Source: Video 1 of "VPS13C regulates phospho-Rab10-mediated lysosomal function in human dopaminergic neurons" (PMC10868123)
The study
Mutations in the VPS13C gene are linked to early-onset Parkinson's disease. The authors lower VPS13C with shRNA in dopaminergic neurons derived from human induced pluripotent stem cells, and use live imaging and biochemistry to study lysosomes.

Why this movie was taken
It is the control example for the lysosome motility measurements; a separate movie shows a knockdown neuron. The control neurons received a non-targeting shRNA by lentivirus on day 56 and were imaged live around day 70. Green is LAMP1-mGFP, a membrane marker of late endosomes and lysosomes; the authors call all LAMP1-positive vesicles lysosomes. There is a single panel, labelled "Control". Spinning-disk confocal, 100x objective; the methods describe bleaching correction, denoising and deconvolution. The methods give one frame every 2 s for 3 min, but this file has only 24 frames and no clock, so its real interval and span are unsure. Playback 25 frames per second. Scale bar 10 µm.

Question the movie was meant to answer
How, and how much, do individual lysosomes move in a control neuron, and where in the cell are they?

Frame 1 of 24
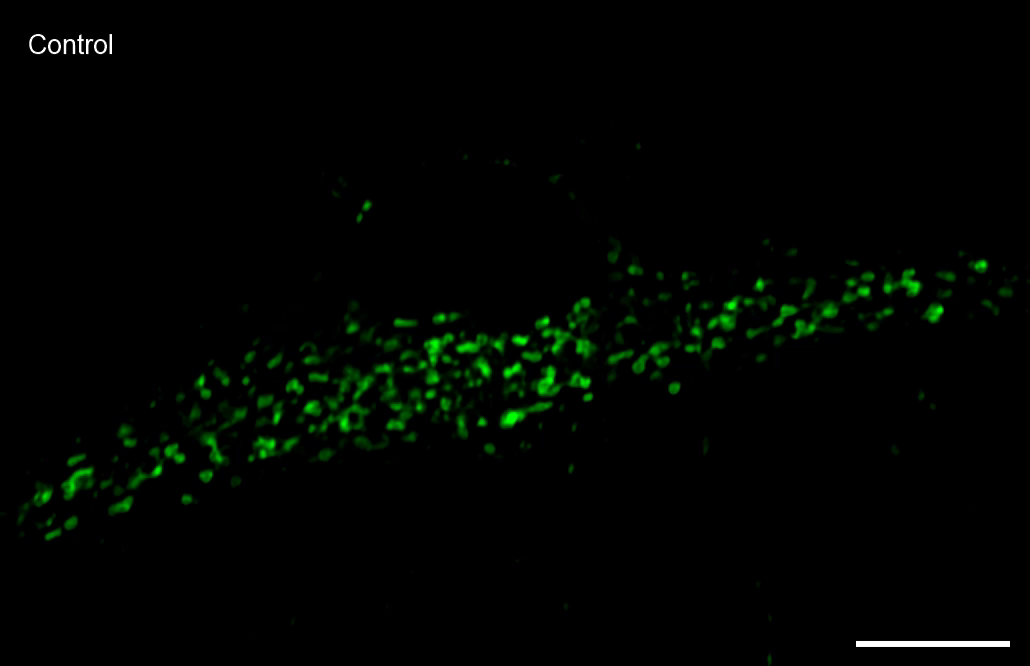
A human dopaminergic neuron keeps its lysosomes packed in the cell body and along its tapering extensions, where they digest material delivered by endocytosis and autophagy. From other work, kinesins recruited through BORC and Arl8 carry lysosomes outward along microtubules, while dynein, recruited through Rab7 or JIP4 adaptors, brings them back; between runs they pause, often tethered to the ER. VPS13C is a bridge-like lipid transfer protein at ER–late endosome/lysosome contacts, so its loss could alter both lysosomal membrane and movement. This non-targeting shRNA neuron supplies the baseline.

At the start, hundreds of LAMP1-positive vesicles crowd a band of cytoplasm that narrows at both ends, probably into neurites. The band curves beneath an empty oval roughly 15 µm across, rimmed by a few vesicles: most likely the nucleus, which excludes lysosomes and confines most of them to one side. Many vesicles are round and about half a micrometre to one micrometre wide, some with hollow centres, as expected for a marker in the limiting membrane. Others are elongated, which could mean tubules or neighbours too close to resolve. Many in the extensions lie along the long axis, perhaps following microtubules, but a single frame cannot show which are moving.

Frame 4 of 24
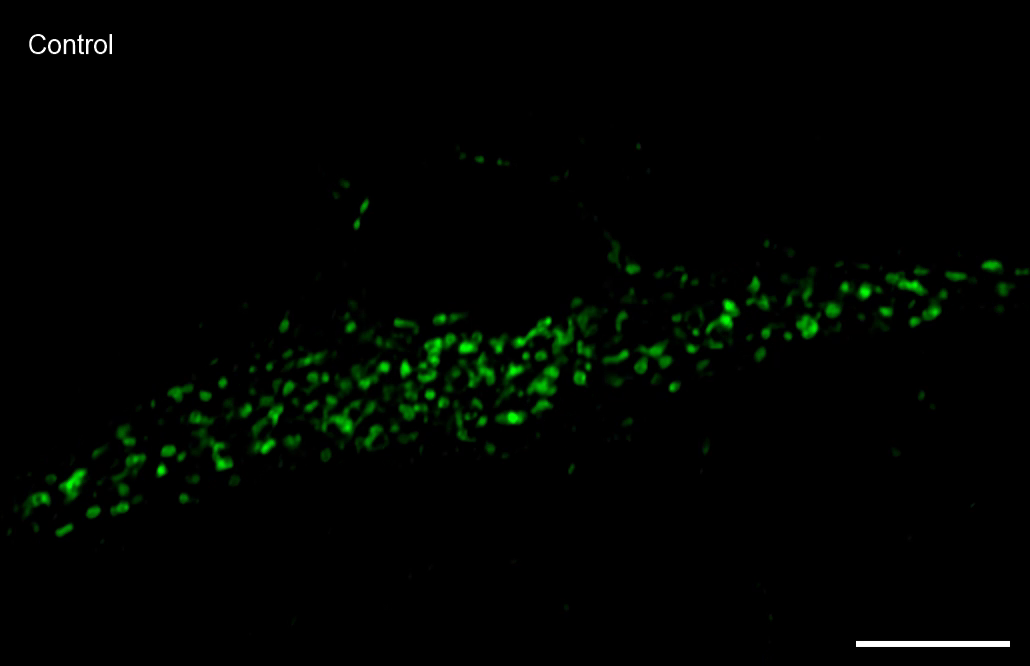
The neuron's lysosomes behave as a mixed population: many jostle in place while a few make directed trips, and the perinuclear cluster persists even as its members rearrange. The longest trip is sideways: one lysosome, drawn out along its path on the way, leaves the base of the left extension and covers about 3 µm to the cell's margin on the nuclear side. Farther out in that extension, another advances about 1.5 µm along the long axis toward the cell body, with most of the shift in the last two frames. At the far end of the opposite extension, a third lengthens and shifts outward by just under a micrometre. Runs like these suggest motor transport on microtubules, some of it not aligned with the cell's long axis. Direction alone cannot identify dynein or kinesin, because microtubule polarity is mixed in dendrites and the neurites are unidentified.

Several vesicles hold position, including a bar-shaped one beside the nucleus and a round one at the cluster's outer margin, probably through tethering or crowding. A bright vesicle loses its elongated extension, leaving a separate neighbour; this could be fission or merely two lysosomes drifting apart. Without a firm frame interval, speeds stay uncertain.

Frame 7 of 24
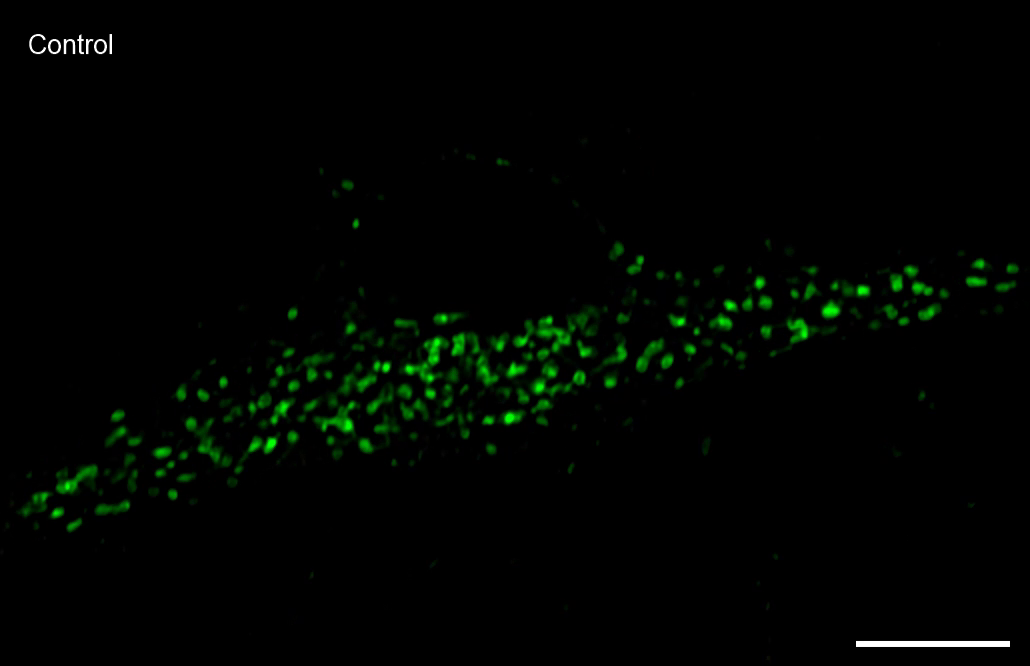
The neuron sends a lysosome on a sustained outward run while most of its neighbours stay confined. At the cytoplasm's margin, one LAMP1-positive vesicle separates from a touching partner and travels about 4 µm into the left extension, covering 1–1.8 µm in every frame. Its partner hardly moves, so drift of the cell cannot explain the run; a motor on a microtubule probably does. The lysosome that earlier ran to the margin on the nuclear side has stopped there, so a run can end in a stable stay. Meanwhile, a bar-shaped lysosome farther out creeps about 0.6 µm toward the cell body, so traffic in this extension goes both ways.

Nearby, one lysosome catches up with another and they stay joined as a single elongated shape. This might be contact or fusion; LAMP1 alone cannot show whether their contents mix. Among the vesicles at the extension's base, a thin strand lengthens from about 2 to 3 µm until it reaches a neighbour, then shortens to a compact body, which fits a tubule extending and retracting, or vesicles passing in file.

The bar beside the nucleus and several cluster members still hold position. One of an isolated pair near the nucleus disappears within a single frame, by leaving the focal plane or moving away quickly.

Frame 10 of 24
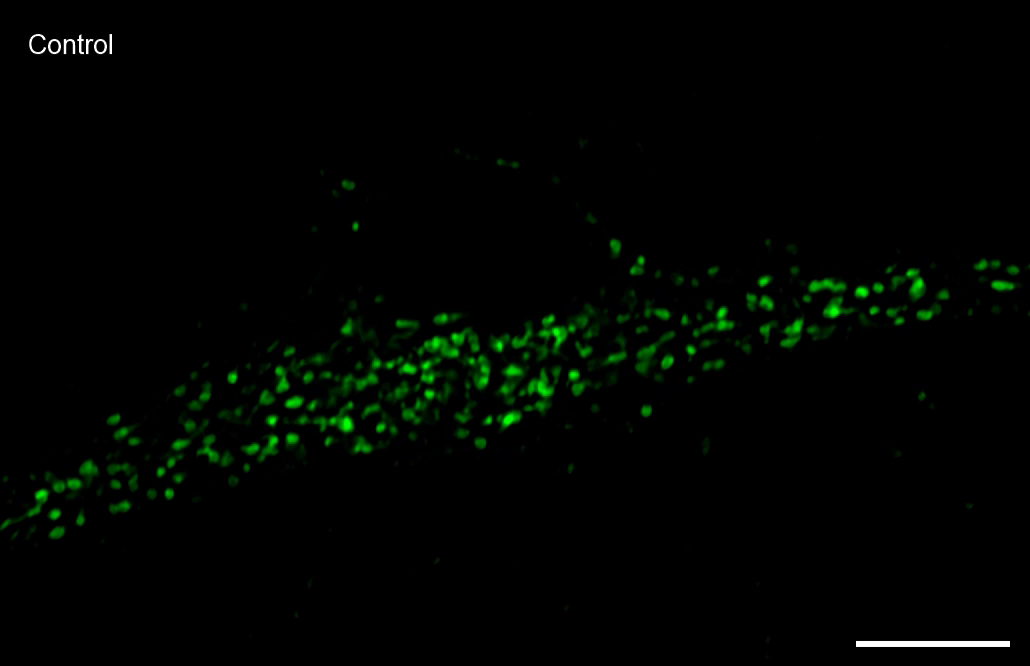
The neuron's lysosomes move in depth as well as along the cytoplasm, so part of the traffic escapes a single focal plane. An isolated LAMP1-positive vesicle below the band, toward the opposite extension, is faint at first, then bright, and stays in place, so it probably rose into focus. A vesicle beside the nucleus vanishes within one frame, perhaps by the reverse route or a fast run.

At the outer end of the left extension, LAMP1 membrane draws out into a thin process at least 3 µm long, pointing away from the cell body and reaching the edge of view. Its growth over successive frames favours a motor-pulled tubule, although overlapping vesicles in single file could look similar. In the same extension, the lysosome that had joined another parts from it within a frame and touches the bar-shaped one farther out; by the end it is separate again, so that meeting was contact rather than stable fusion. Near the base of the opposite extension, another streak of about 3 µm lasts one frame and gives way to two touching vesicles; tubule breakage or simply passing vesicles could explain it.

The bar beside the nucleus still holds position, and the perinuclear cluster keeps its overall place, consistent with most lysosomes being confined.

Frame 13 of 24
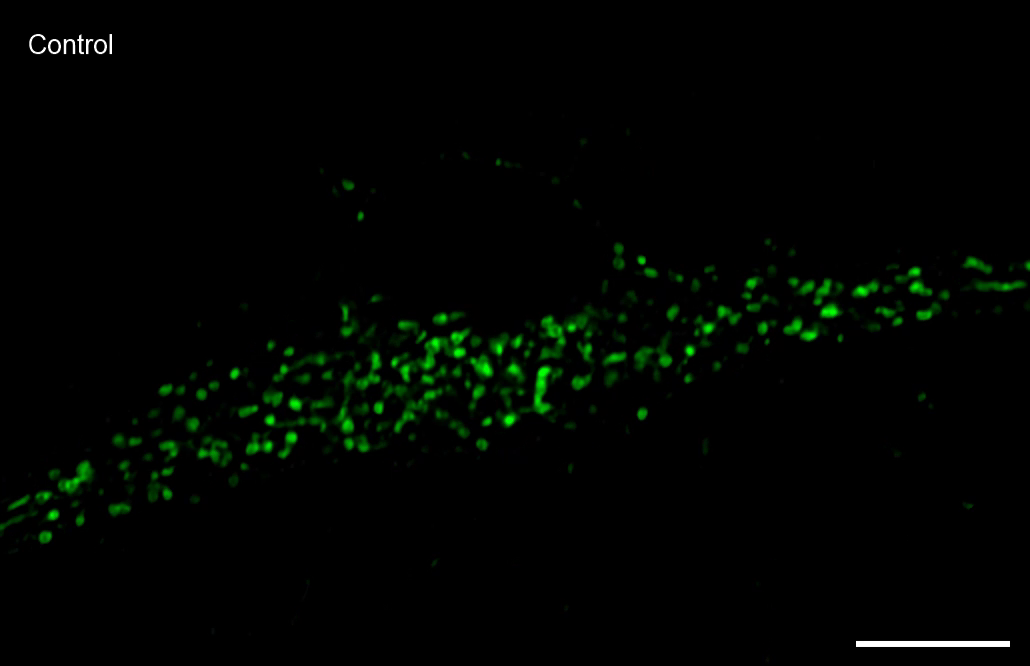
The neuron's lysosomes keep changing partners and shape within a cluster that stays put. In the half of the cluster away from the nucleus, bright LAMP1-positive vesicles gather into a column almost 3 µm long, lying across the cell's long axis. One bright round vesicle travels 1–2 µm sideways to join the column's end on the nuclear side, first forming a hook that then straightens. The column is beaded early and smoother later, so docked neighbours, fusion or one tubule all remain possible; if microtubules guide the gathering, not all tracks here run lengthwise.

At the nuclear rim, one elongated lysosome resolves into two touching round ones, and one of an adjacent pair slips away by about half a micrometre. Fission or separation of tethered vesicles would both fit. Across the nucleus, an isolated vesicle creeps about 0.7 µm farther from the cluster while its neighbour stays still, so this is local movement rather than cell drift.

At the far end of the opposite extension, LAMP1 membrane forms a streak of 3–4 µm along the axis, either a tubule or lysosomes in file. In the left extension, the thin process now lies beside a second, parallel streak, suggesting neighbouring tracks.

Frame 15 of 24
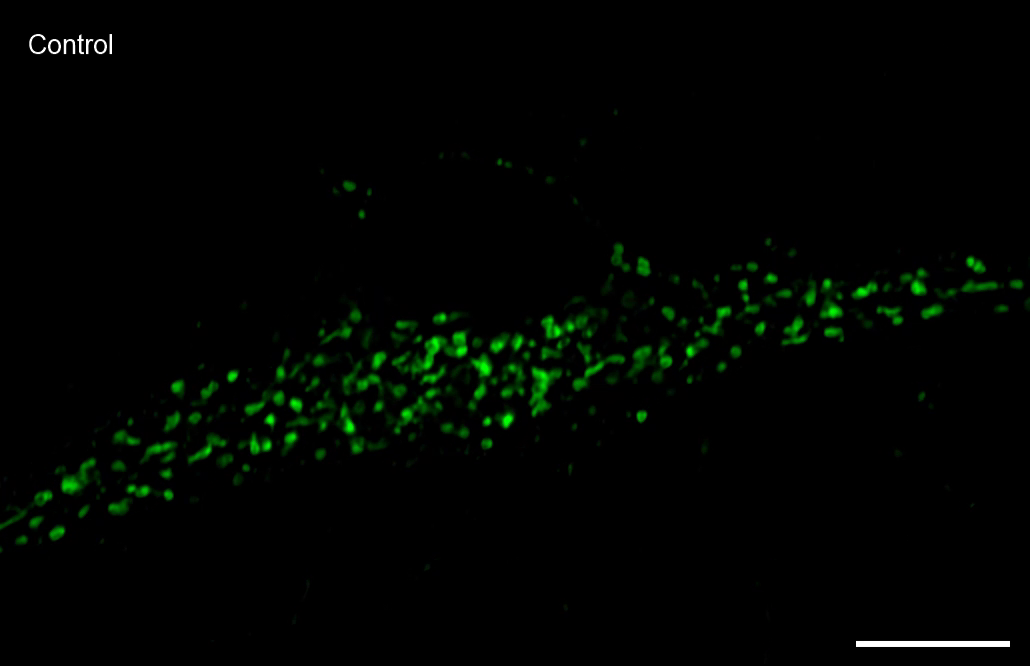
The neuron's lysosomes make and break contacts reversibly. At the nuclear rim, the vesicle that had slipped away returns to touch its neighbour, while the two round ones beside them close up again. Such back-and-forth movement suits local tethering or short motor-driven reversals, and weakens the earlier suggestion of fission for these pairs. The bright column in the cluster loosens into a broader, irregular group, supporting docked vesicles over one stable tubule.

Just beyond it, toward the opposite extension, separate LAMP1-positive vesicles line up over two frames into a slanted chain about 3.5 µm long, either a growing tubule or lysosomes sharing a track. The lower streak at that extension's far end shortens and leaves a separate vesicle beyond it, by breakage or by vesicles in file spreading apart.

In the left extension, one lysosome creeps about 0.8 µm toward the cell body over both frames, while the isolated vesicle below the band barely moves.

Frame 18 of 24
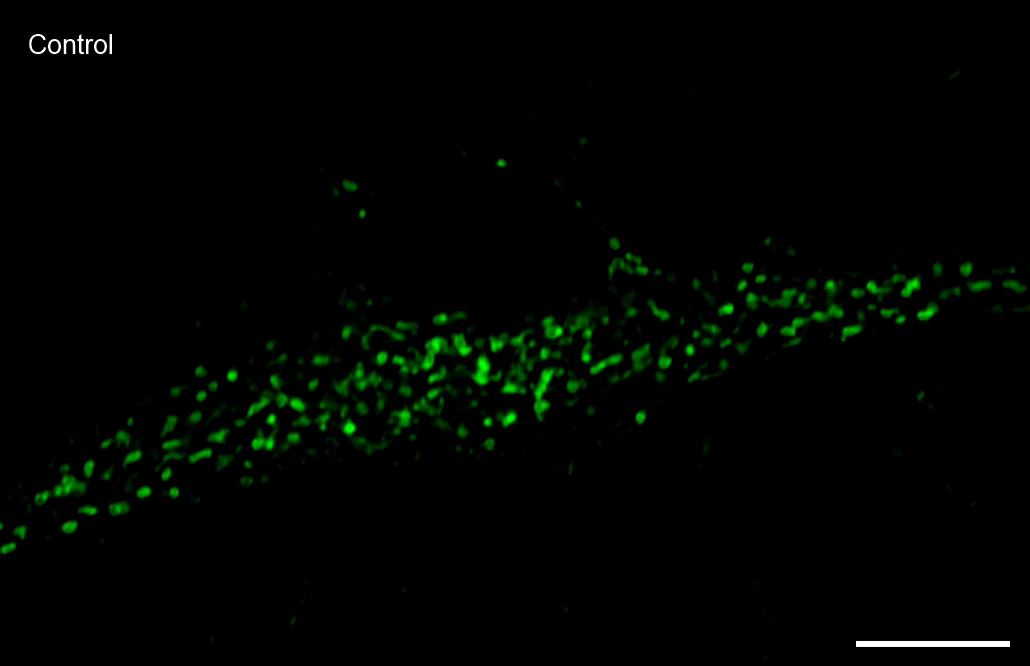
The neuron's lysosomes travel both ways within the same narrow stretch of cytoplasm. In the left extension, one lysosome keeps creeping toward the cell body, by about 0.9 µm, while a close neighbour moves outward by about 1 µm. Opposed movements so close together rule out bulk flow, and probably reflect different motors, or the same motor on oppositely oriented microtubules. A bright lysosome also appears within one frame at the edge of view, where only a dimmer vesicle had been nearby; it probably entered from farther out, and then hovers. The thin process beside them shortens and withdraws to the edge of view, farther from the cell body.

Two touching vesicles nearby become one that stays single for three frames; fusion is possible, but one could overlie the other or leave focus. At the far end of the opposite extension, the long streak separates into two bodies in file, by tubule scission or lysosomes parting on one track.

Beside the nucleus, LAMP1 membrane forms a curved strand about 3 µm long over the last two frames, its smooth arc suggesting a tubule. A second smooth arc, 3–4 µm long, lines the cluster's margin away from the nucleus and persists, either a longer-lived tubule or membrane bordering an unlabelled organelle. The isolated vesicle below the band and a bright pair in the cluster barely move.

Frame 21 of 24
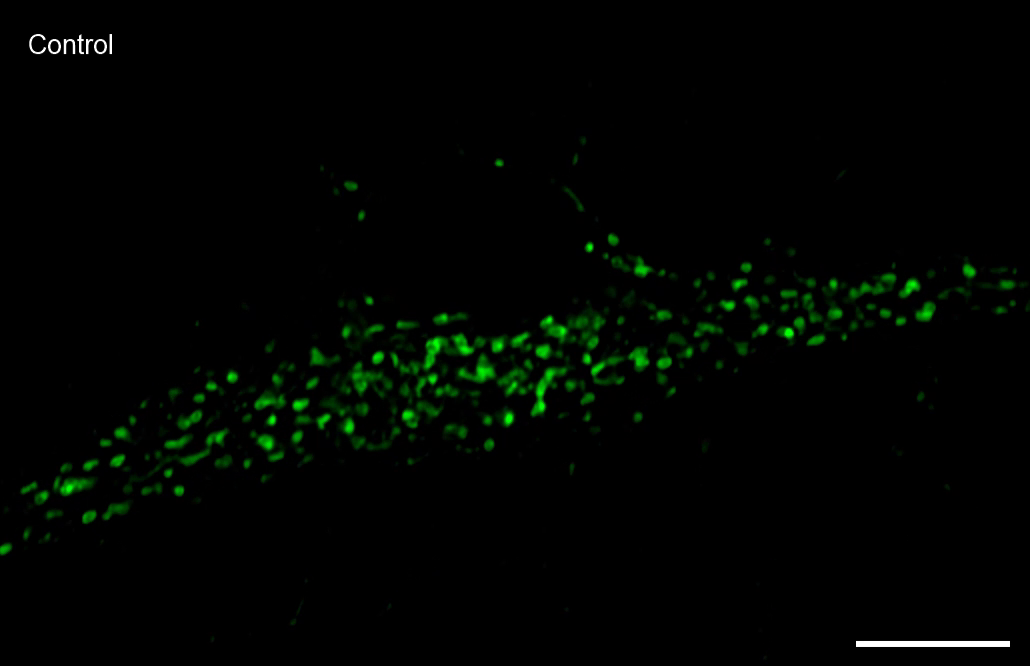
The neuron culture shows its fastest traffic outside the crowded cell body. A faint, slender LAMP1-positive carrier beyond the nuclear side of the cell travels almost 10 µm along a nearly straight path toward the cell, slowly at first and then about 4 µm per frame. It probably rides microtubules in a thin, unlabelled neurite, which may belong to another cell. This far outpaces the extensions' traffic. Across the cell, another faint carrier moves away by only about 1.4 µm over the same frames, so lying outside the crowd does not by itself ensure a fast run.

On the far rim of the nucleus, an isolated lysosome grows a thin tail of just over 1 µm; the tail then separates and vanishes, by tubule scission or a small vesicle leaving. At the nuclear rim toward the opposite extension, a thin 2 µm strand spans two earlier spots, perhaps a tubule on a track. A nearby vesicle brightens in place, while the one below the band dims, so both probably shift in depth.

In the left extension, the lysosome that had looked single draws out and shows two bodies again, which weakens the case for fusion, although a faint neighbour could be one of them. The curved strand beside the nucleus breaks up, while the arc at the cluster's outer margin remains, so such shapes differ in lifetime. A bright 3 µm chain in the cluster holds position.

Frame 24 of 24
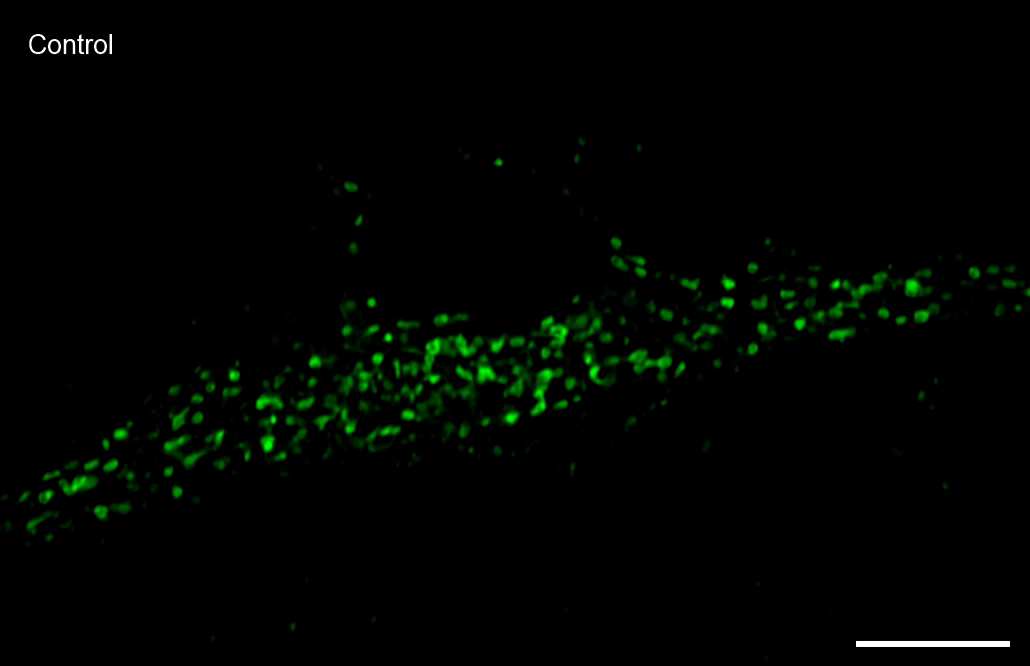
The neuron closes the sequence with another directed run, while its perinuclear cluster stays in place. At the nuclear rim, one LAMP1-positive vesicle leaves a touching group and travels about 3 µm toward the opposite extension, roughly 1 µm per frame. Its former neighbours stay behind, so a motor on a track beside the nucleus probably carries it. At the outer end of the left extension, what looks like a single lysosome moves 2–3 µm toward the cell body and then appears elongated, so transport remains two-way.

The thin strand at the nuclear rim disappears within one frame, leaving faint spots; it was a brief tubule or a vesicle in motion. Nearby, a bright vesicle vanishes, while across the nucleus another brightens in place, probably by shifting in depth.

The bright chain in the cluster still holds position. In this control neuron, most lysosomes look confined around the nucleus and a minority make runs, though the exact mobile fraction and speeds need tracking and a known interval.

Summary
The neuron keeps most of its lysosomes in cytoplasm on one side of a probable nucleus and sends a minority along tracks. From other work, kinesin and dynein drive runs along microtubules (PMC9452499), while tethers, including ER contacts, hold lysosomes between them. The cluster kept its overall place from frame 1 to 24, although its members jostled, touched and separated. One lysosome ran about 3 µm to the cell's margin by frame 4, and another about 4 µm outward in the left extension by frame 7. By frame 18, neighbours there moved in opposite directions, which excludes bulk flow and fits motor transport. Several apparent mergers came apart again (frames 8 and 19–21), so most meetings look like contact. LAMP1 membrane also formed strands, including a process in the left extension (frames 8–17) and an arc beside the nucleus (frames 17–19). By frame 21, a faint carrier outside the main cytoplasm covered almost 10 µm. By frame 24, another lysosome had run about 3 µm along the nuclear rim. At 2 s per frame the movie would span about 46 s, but its interval is unconfirmed.

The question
The movie answers partly. Location is clearest: LAMP1-positive vesicles crowd the perinuclear cytoplasm and both extensions, with a few on the nucleus's far side (frames 1–24). Motion is mixed. Many vesicles stay within about a micrometre, including the bar beside the nucleus throughout, while some make stepwise runs of 2–4 µm at roughly 1–2 µm per frame (frames 1–7 and 21–24). The perinuclear arrangement persists better than that of the extensions: by frame 24 its pattern still correlates with frame 1 at 0.57, against 0.32 and 0.38 in the extensions, where chance overlap gives 0.2–0.3. Traffic goes both ways (frame 18), and one faint carrier reached about 4 µm per frame (frames 18–21). Crowding, focus changes and the uncertain interval prevent a reliable mobile fraction or speed. One control neuron also cannot show what VPS13C loss does.

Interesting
1. LAMP1 strands, 2–4 µm long, appear and break up within a few frames (frames 5–21), but an arc at the cluster's margin away from the nucleus lasts from about frame 14 to 23. They could be tubules used for membrane recycling or lysosome reformation; the lasting arc might instead border an unlabelled organelle. Confidence is moderate for the arcs and low elsewhere, because aligned or moving vesicles look similar. Faster super-resolution imaging with a lumenal dextran and a microtubule label would test this.

2. Some lysosomes stay fixed while neighbours move, notably the bar beside the nucleus (frames 1–24). Stable tethering to ER or nuclear envelope could explain this. I am confident of the immobility but not its cause. ER and VPS13C co-imaging, acute tether disruption and nocodazole could separate tethering from crowding or stalled motors.

3. The fastest carrier is faint, slender, outside the main cytoplasm and heading toward the cell (frames 18–21). It could be an axonal late endosome or transport carrier, perhaps from another cell. A second faint carrier outside the cell crept away by only about 5 µm over ten frames (frames 13–23), so these carriers differ in speed. Confidence is moderate for the fast run, based on one object, and low for its identity. Sparse labelling, axon and dendrite markers, and a lysosomal protease probe would help.

